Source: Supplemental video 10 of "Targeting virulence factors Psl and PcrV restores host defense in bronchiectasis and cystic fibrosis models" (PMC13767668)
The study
The authors embed P. aeruginosa in agarose beads (sieved between 40 and 100 µm), deliver them into mouse lungs through the mouth and throat, and film immune cells in the lungs of living, anaesthetised, ventilated mice by intravital spinning-disk confocal microscopy. They also test antibodies against bacterial virulence factors.

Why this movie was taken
It is one of a series following neutrophils at different times after bead infection; this one covers about 24 to 25 h after infection. The mice are Catchup mice, whose neutrophils carry tdTomato driven from the Ly6G locus (red). The bacteria in the beads are green; overlap of red and green appears yellow. No antibody treatment is mentioned. Single panel, 10× objective; the methods describe z-stacks 50 µm deep in 5 µm steps. The printed clock counts from the start of recording, 0 to about 1 h 2 min, in 40 frames (about 95 s apart if evenly spaced). Scale bar 100 µm.

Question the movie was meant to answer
At one day after infection, where are the neutrophils relative to the bacterial beads, and how do they move over an hour?

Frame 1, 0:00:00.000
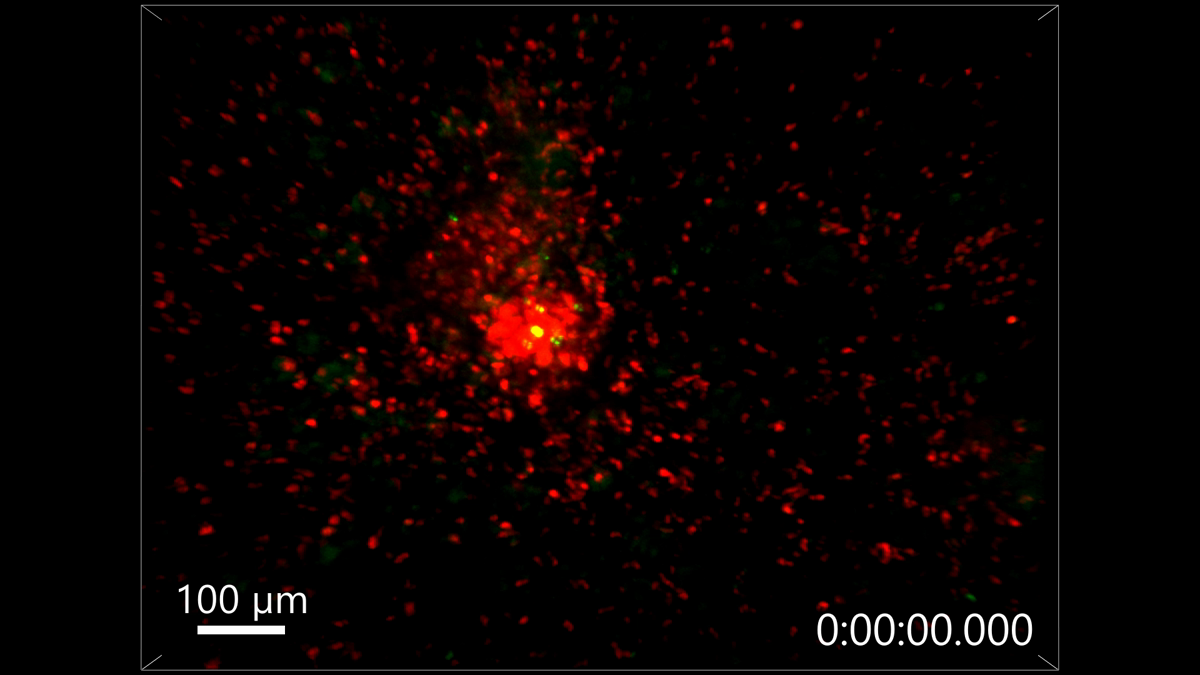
The lung keeps a large pool of neutrophils in its alveolar capillaries, ready to crawl out into the airspaces when epithelium and macrophages signal infection. Here that defence faces P. aeruginosa held in agarose, which mimics the protected aggregates of chronic airway disease: a bead 40 to 100 µm wide is far too big for one neutrophil (roughly 10 µm) to engulf, so neutrophils can only gather around it, work into the gel, or catch bacteria that escape. The recording asks whether, a day in, they are still converging on the bacteria, holding station or patrolling.

At the start, recruitment is already well established. Ly6G-tdTomato neutrophils are packed into a nearly confluent cluster about 100 µm across, with the brightest bacterial focus, some 10 to 15 µm wide, and several smaller ones inside it. These are probably microcolonies in one bead, whose agarose is unlabelled. The overlap of signals puts neutrophils and bacteria in the same place, but through a 50 µm stack it cannot prove phagocytosis. A looser, dimmer crowd extends to one side of the cluster, perhaps deeper in the tissue. Hundreds of separate neutrophils, some elongated, occupy the surrounding lung, probably in capillaries and alveolar walls. The faint, diffuse bacterial-channel patches may be tissue or macrophage autofluorescence.

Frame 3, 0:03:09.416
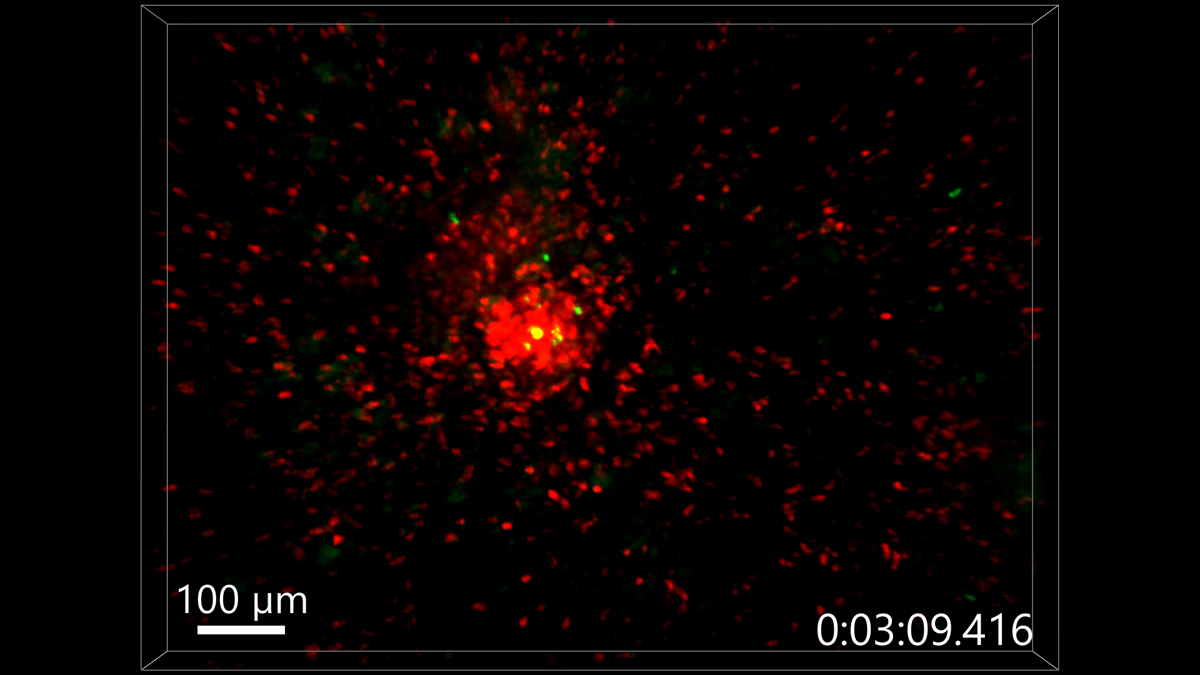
The neutrophils are holding the infected site as a group while many individual cells around it keep moving. The dense cluster and its main bacterial focus stay within a few micrometres of where they were, so the tissue has barely drifted sideways. The scattered neutrophils are only partly redrawn at each 95 s step. About half of those bordering the cluster are matched by a cell within 5 µm of the same place in the next frame, against about one in six by chance, and just over four in ten farther out. Two populations therefore seem mixed: slow or arrested cells, as expected of neutrophils lodged in capillaries, and faster ones. Neutrophils crawling at the 5 to 15 µm/min typical of tissue would cover about 8 to 24 µm in that time, enough to swap places with neighbours; others may ride in blood flow or shift in depth with ventilation. Individual paths and any net inward bias cannot yet be read.

The large bacterial foci persist, with no sign of clearance in three minutes. Small foci at and beyond the cluster edge look brighter, more likely from a change in depth than growth, since P. aeruginosa needs tens of minutes to divide. A bacterial-channel object newly visible roughly 500 µm away could be free or cell-carried bacteria, but appears in only one frame.

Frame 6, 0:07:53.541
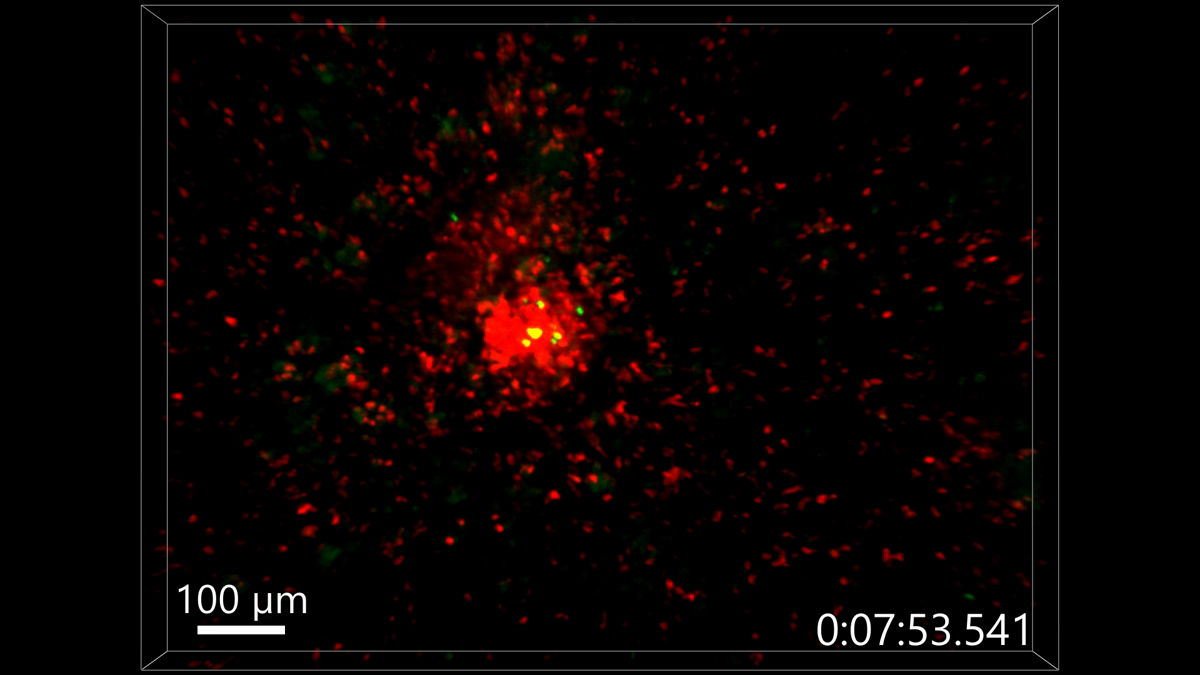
The neutrophils keep the bacterial site densely occupied, and the cluster now looks more confluent: cell outlines that could be told apart on its flank have merged into a nearly continuous mass, without clear outward growth. Arriving cells packing in, or a slight change in depth, could explain this. Over the same minutes, the tissue just beyond one edge of the cluster becomes sparser. Cells there may have joined the cluster, but neutrophils also thin out elsewhere, so inward recruitment is not shown.

The main bacterial focus persists in place, consistent with bacteria held in gel. Smaller foci brighten or fade at nearly fixed positions, favouring changes in depth or overlying cells over swimming or killing. The distant bacterial object has lost its brightness.

Well away from the cluster, several neutrophils now lie in a loose ring roughly 40 µm wide beside a diffuse patch. They may outline an alveolus or gather at a minor target; one view cannot distinguish these.

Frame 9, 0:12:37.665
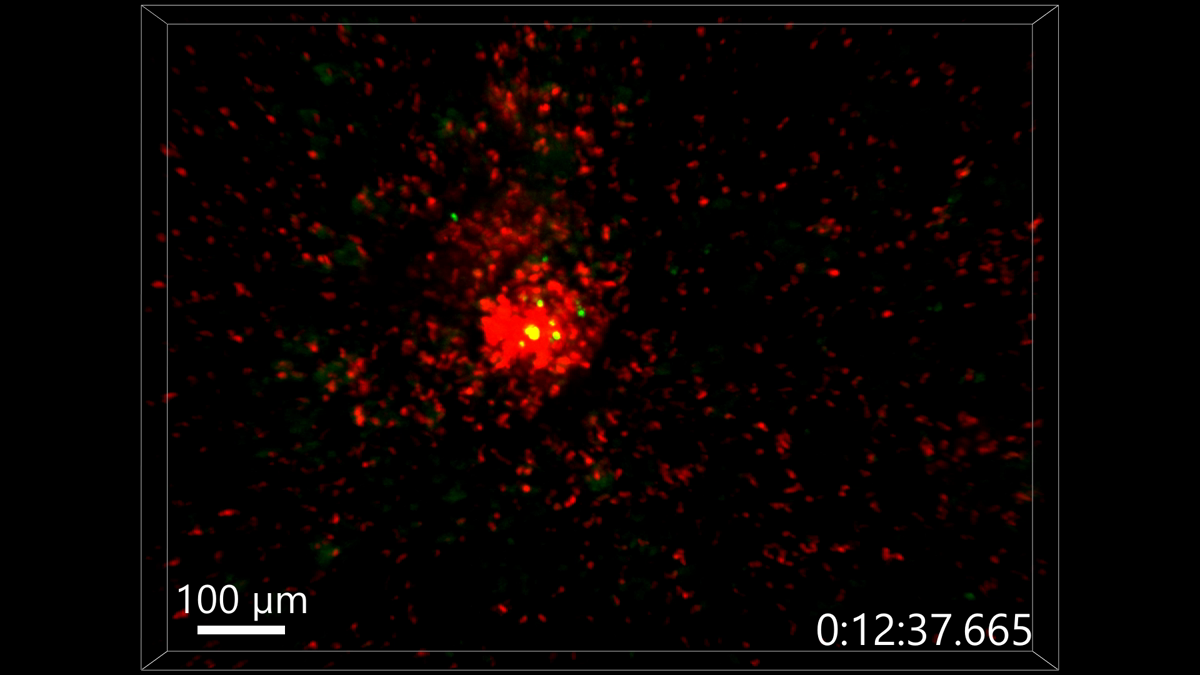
The neutrophils keep the bacterial site occupied while the make-up of its margin changes, more like a maintained siege than a growing swarm. One flank of the cluster stays a solid mass, but the opposite flank, around the smaller bacterial foci, again resolves into separate cells. The increased confluence noted earlier was therefore at least partly reversible: neutrophils may be loosening and rearranging there, or depth may have shifted, and it should not be read as steady recruitment. The loose ring of neutrophils also broke up within about 95 s, arguing against a stable gathering.

The main bacterial focus persists, consistent with microcolonies sheltered in agarose. A small neighbouring focus dims only in the last frame, too briefly to call killing. About 160 µm from the main focus, a compact bacterial object stays fixed without neutrophils massing on it. It may give too little signal to start a swarm, perhaps because it holds few or dead bacteria or sits inside a macrophage.

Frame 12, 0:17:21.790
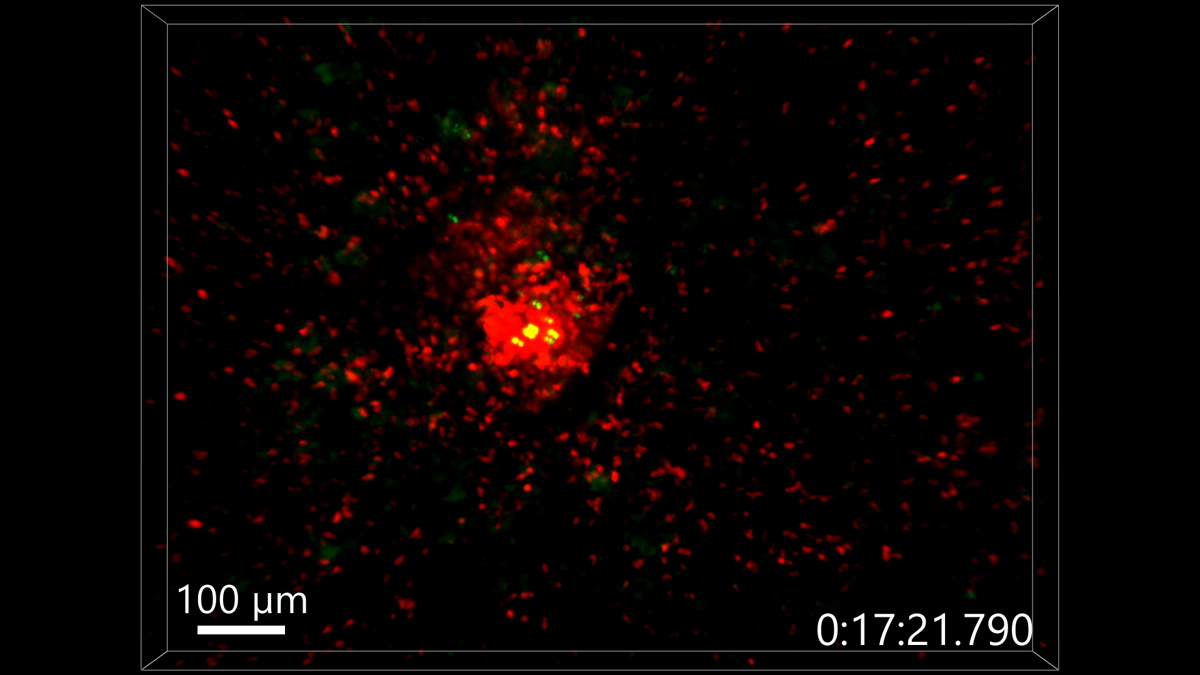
The neutrophils go on holding the bacterial site without visibly clearing it or enlarging their cluster. The densest mass still surrounds the main bacterial focus, while half or more of the scattered neutrophils change place at each step and the rest stay put. On the side away from the solid flank, the cluster ends along a fairly straight border with few cells beyond it, so an airway, vessel or septal wall may limit where neutrophils can pack.

One bacterial focus at the cluster margin is bright until about 14 min, then stays dim in the next two frames. Neutrophil killing, masking by overlying cells or a shift in depth could each explain that. Several foci, including the isolated object, briefly look paired; tissue movement between z-planes fits better than division, because the pairing comes and goes together.

In the last frame, fine bacterial-channel specks appear within a distant diffuse patch. They could be bacteria or debris inside a macrophage, but one frame cannot establish uptake or spread.

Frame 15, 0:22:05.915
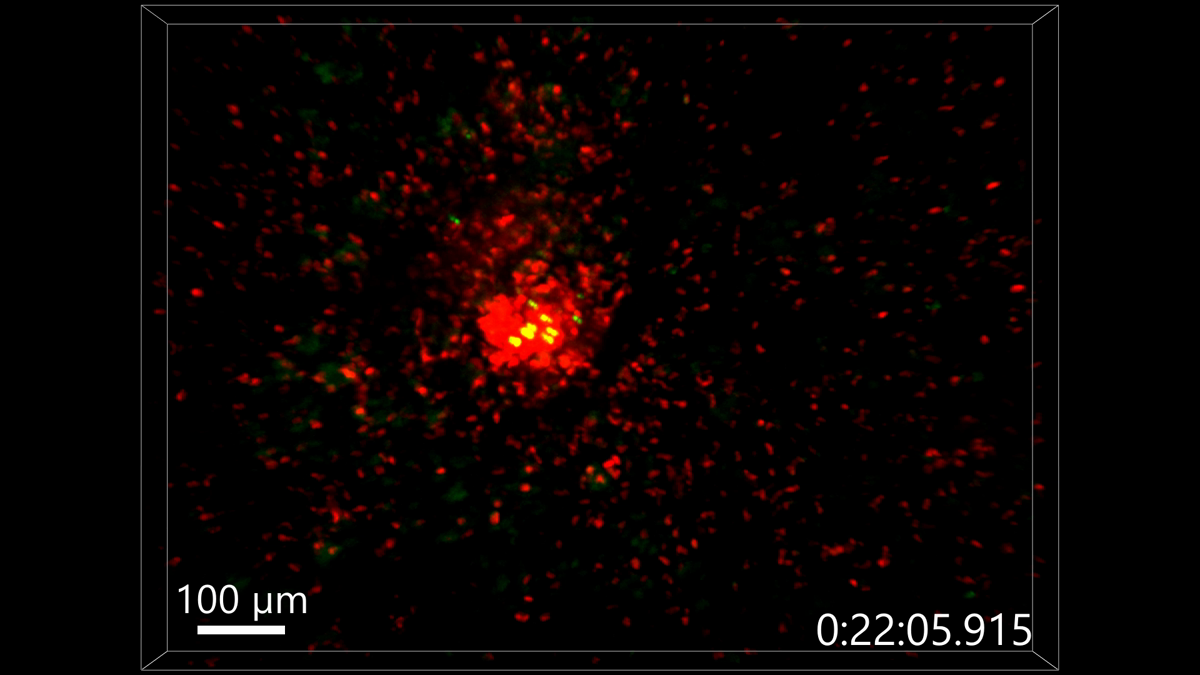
The neutrophils are still besieging the bacteria without any measurable advance. The solid flank beside the main focus keeps its place, while many of the individually visible neutrophils around it rearrange at each step. The dim fringe next to the straight border thins by the last frame, so cells may have moved away or deeper; the crowd is not growing outward.

The bacteria also hold their ground. The focus at the cluster margin that had gone dim by 17 min is bright again at 19 and 22 min, so it was not killed. The main focus and its neighbours look larger and more numerous at 22 min, but several foci, including the isolated object, are again doubled together after looking single in the intervening frames. Tissue motion therefore explains this better than bacterial growth. Another focus, just outside the dense mass, fades over the interval, but killing, masking and depth remain indistinguishable.

About 180 µm away, a neutrophil lies over a diffuse patch in all three frames, and brighter ones stand at its edge, most strikingly a strongly curved cell or touching pair at 20.5 min. They may be engaging a macrophage or bacterial debris. The specks in the other distant patch largely fade, then one reappears near the same spot, favouring retained material over spreading bacteria.

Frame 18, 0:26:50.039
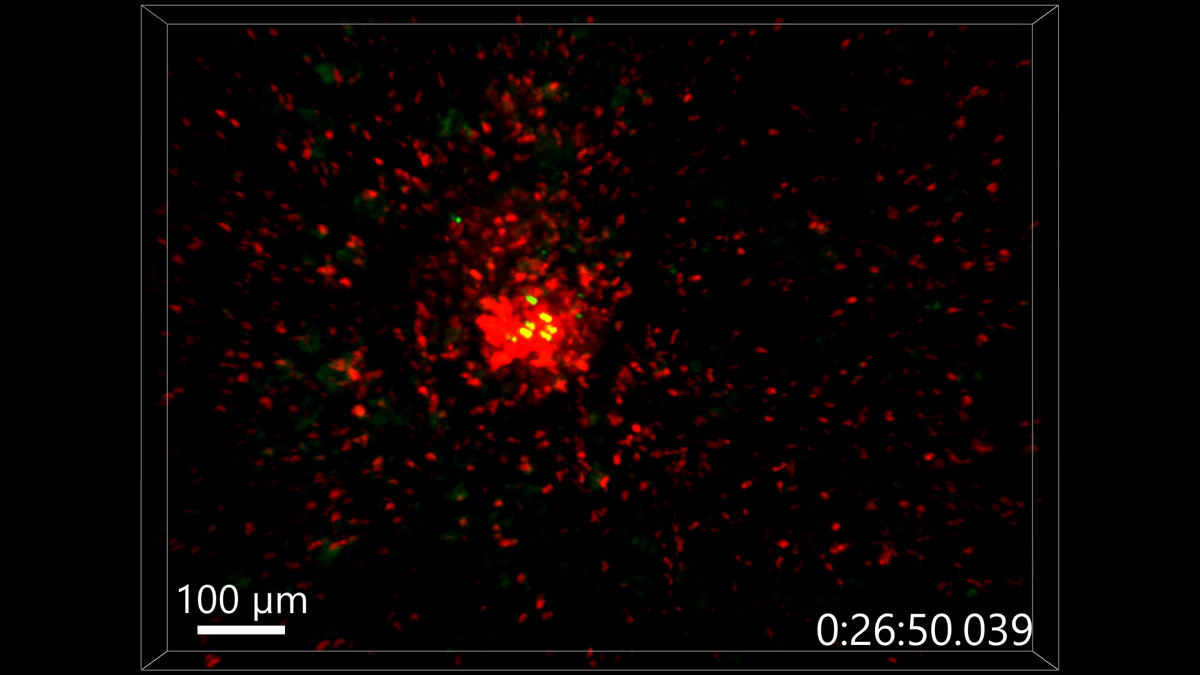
The neutrophils still enclose the bacteria, but the foci inside their cluster are now changing unequally, so local masking or killing becomes worth watching. The main focus shrinks and separates into smaller spots by 25 min, and its neighbour within the solid flank fades stepwise to a speck. Neutrophils may be killing bacteria there or packing over them, but another focus nearer the looser crowd brightens over the same frames. A slight tilt or depth shift of the tissue could produce both changes, so clearance needs the fading foci to stay dim. The focus at the cluster's far edge disappears at 25 min and faintly returns, and the one just outside the dense mass, almost lost at 22 min, flares at 24 min and dims again, showing how unreliable a single loss is.

The solid flank holds its position while its outline becomes more notched, probably as cells at the rim shift or change shape. At the diffuse patch about 180 µm away, the bright neutrophils at the edge largely disperse by the last frame, but one neutrophil still overlaps the patch in every frame, so contact there continues without growing into a swarm. The isolated bacterial object persists, still without a neutrophil mass around it.

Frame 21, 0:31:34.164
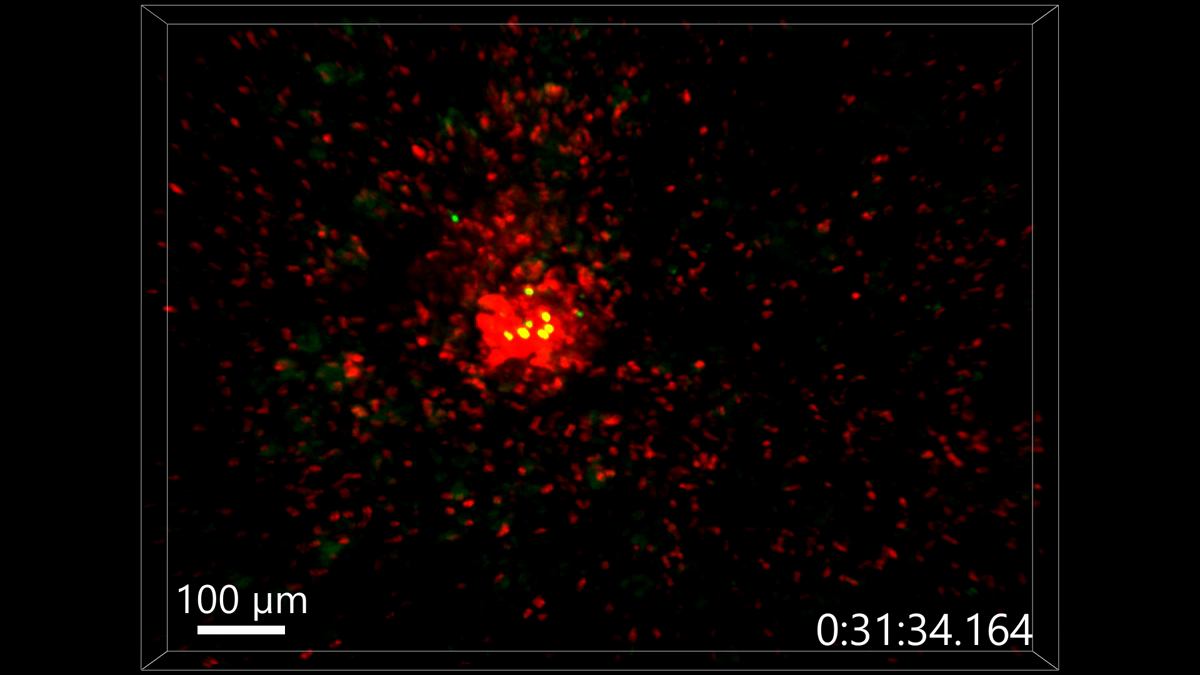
The bacteria inside the neutrophil cluster have outlasted the apparent losses, which weakens the case for local killing. The neighbour of the main focus, reduced to a speck in the solid flank at 27 min, is clearly bright again by 30 to 31 min at the same place, and the main focus is again compact. Masking by shifting neutrophils or a change in depth therefore explains the earlier fading better than clearance. The isolated object and the focus nearest the looser crowd also dim at 28 min and recover, pointing to a shared depth shift.

At the cluster's far edge, a small focus briefly overlaps neutrophil signal at 28 min, then shows without it in the same spot at 31 min. A neutrophil may have passed over or probed it without removing it.

The solid flank's notched rim becomes smoother and rounder without advancing, probably as marginal cells repack. Scattered neutrophils keep rearranging, with no visible convergence on the cluster.

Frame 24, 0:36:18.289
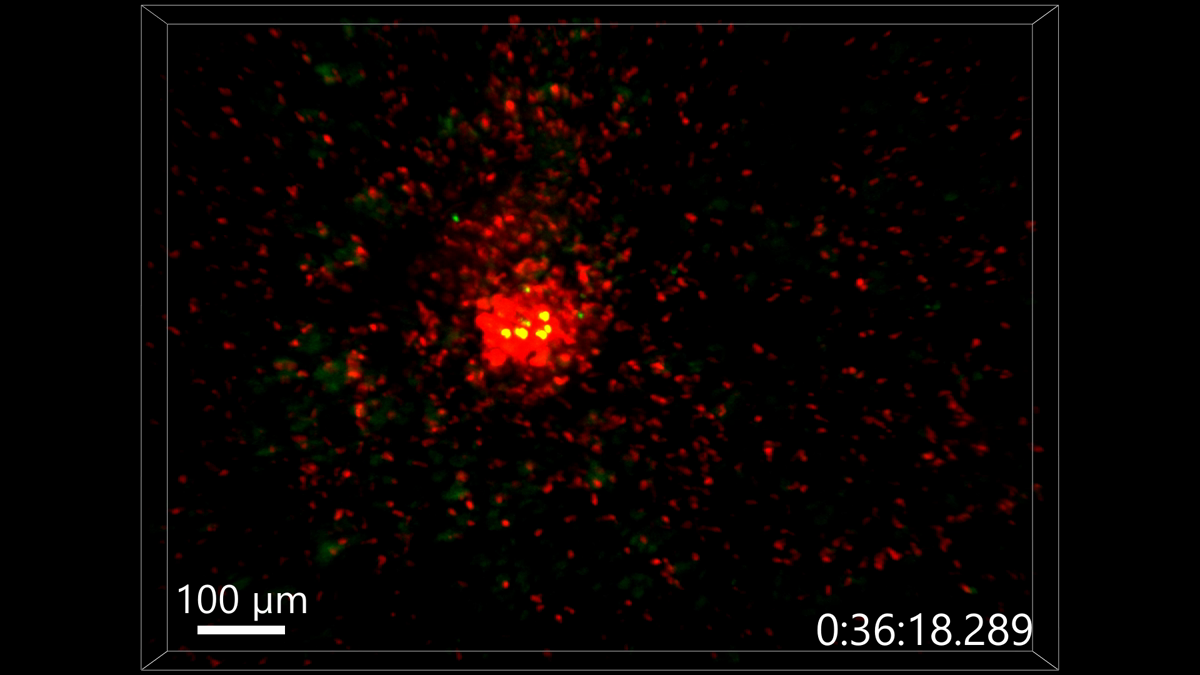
The neutrophils still contain the bacteria without clearing them, and the solid flank's core foci now look sturdier than they did ten minutes ago. The main focus's neighbour, once a speck, stays bright through 36 min, which strengthens the case that its earlier fading was masking or depth rather than killing. The small focus lying between the main focus and the paired foci dims and looks broken up from 35 min. Neutrophils may be pressing over it or killing it, but it must stay dim to count. The focus nearest the looser crowd flickers from frame to frame, so its final dimness means little.

The solid flank's smooth rim becomes lobed again without advancing, suggesting marginal neutrophils shift and repack around a held core. In the looser crowd individual cells become easier to separate, through spreading or a depth change. Scattered neutrophils keep rearranging with no visible convergence, and the isolated bacterial object still draws no swarm.

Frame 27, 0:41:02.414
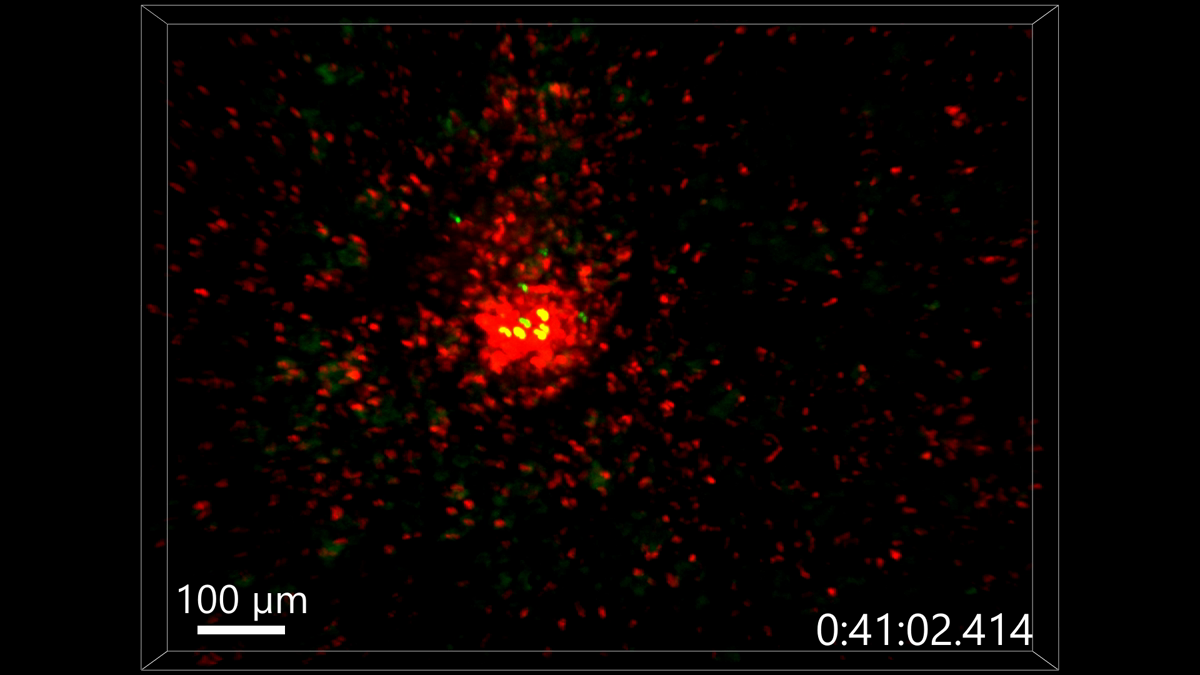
The bacteria have again outlasted an apparent loss, so the neutrophils are containing them without detectable clearance. The small focus between the main focus and the paired foci, which had dimmed and looked broken up, is compact by 38 min and bright through 41 min in the same place. That fails the test set for killing and favours masking by neutrophils or a depth shift.

The larger, more numerous bacterial foci at 39 to 41 min are not good evidence of growth. Several, including the isolated object, become elongated or doubled along a similar direction, as expected when tissue moves between z-planes. A faint focus within the looser crowd also strengthens in the last two frames, close to where one was visible in the first 25 min, so it is more likely back in view than newly seeded.

Neutrophils fill in the margin between the solid mass and the looser crowd, probably by repacking, though depth could contribute. The notched solid flank stays put, and scattered cells rearrange without visible convergence.

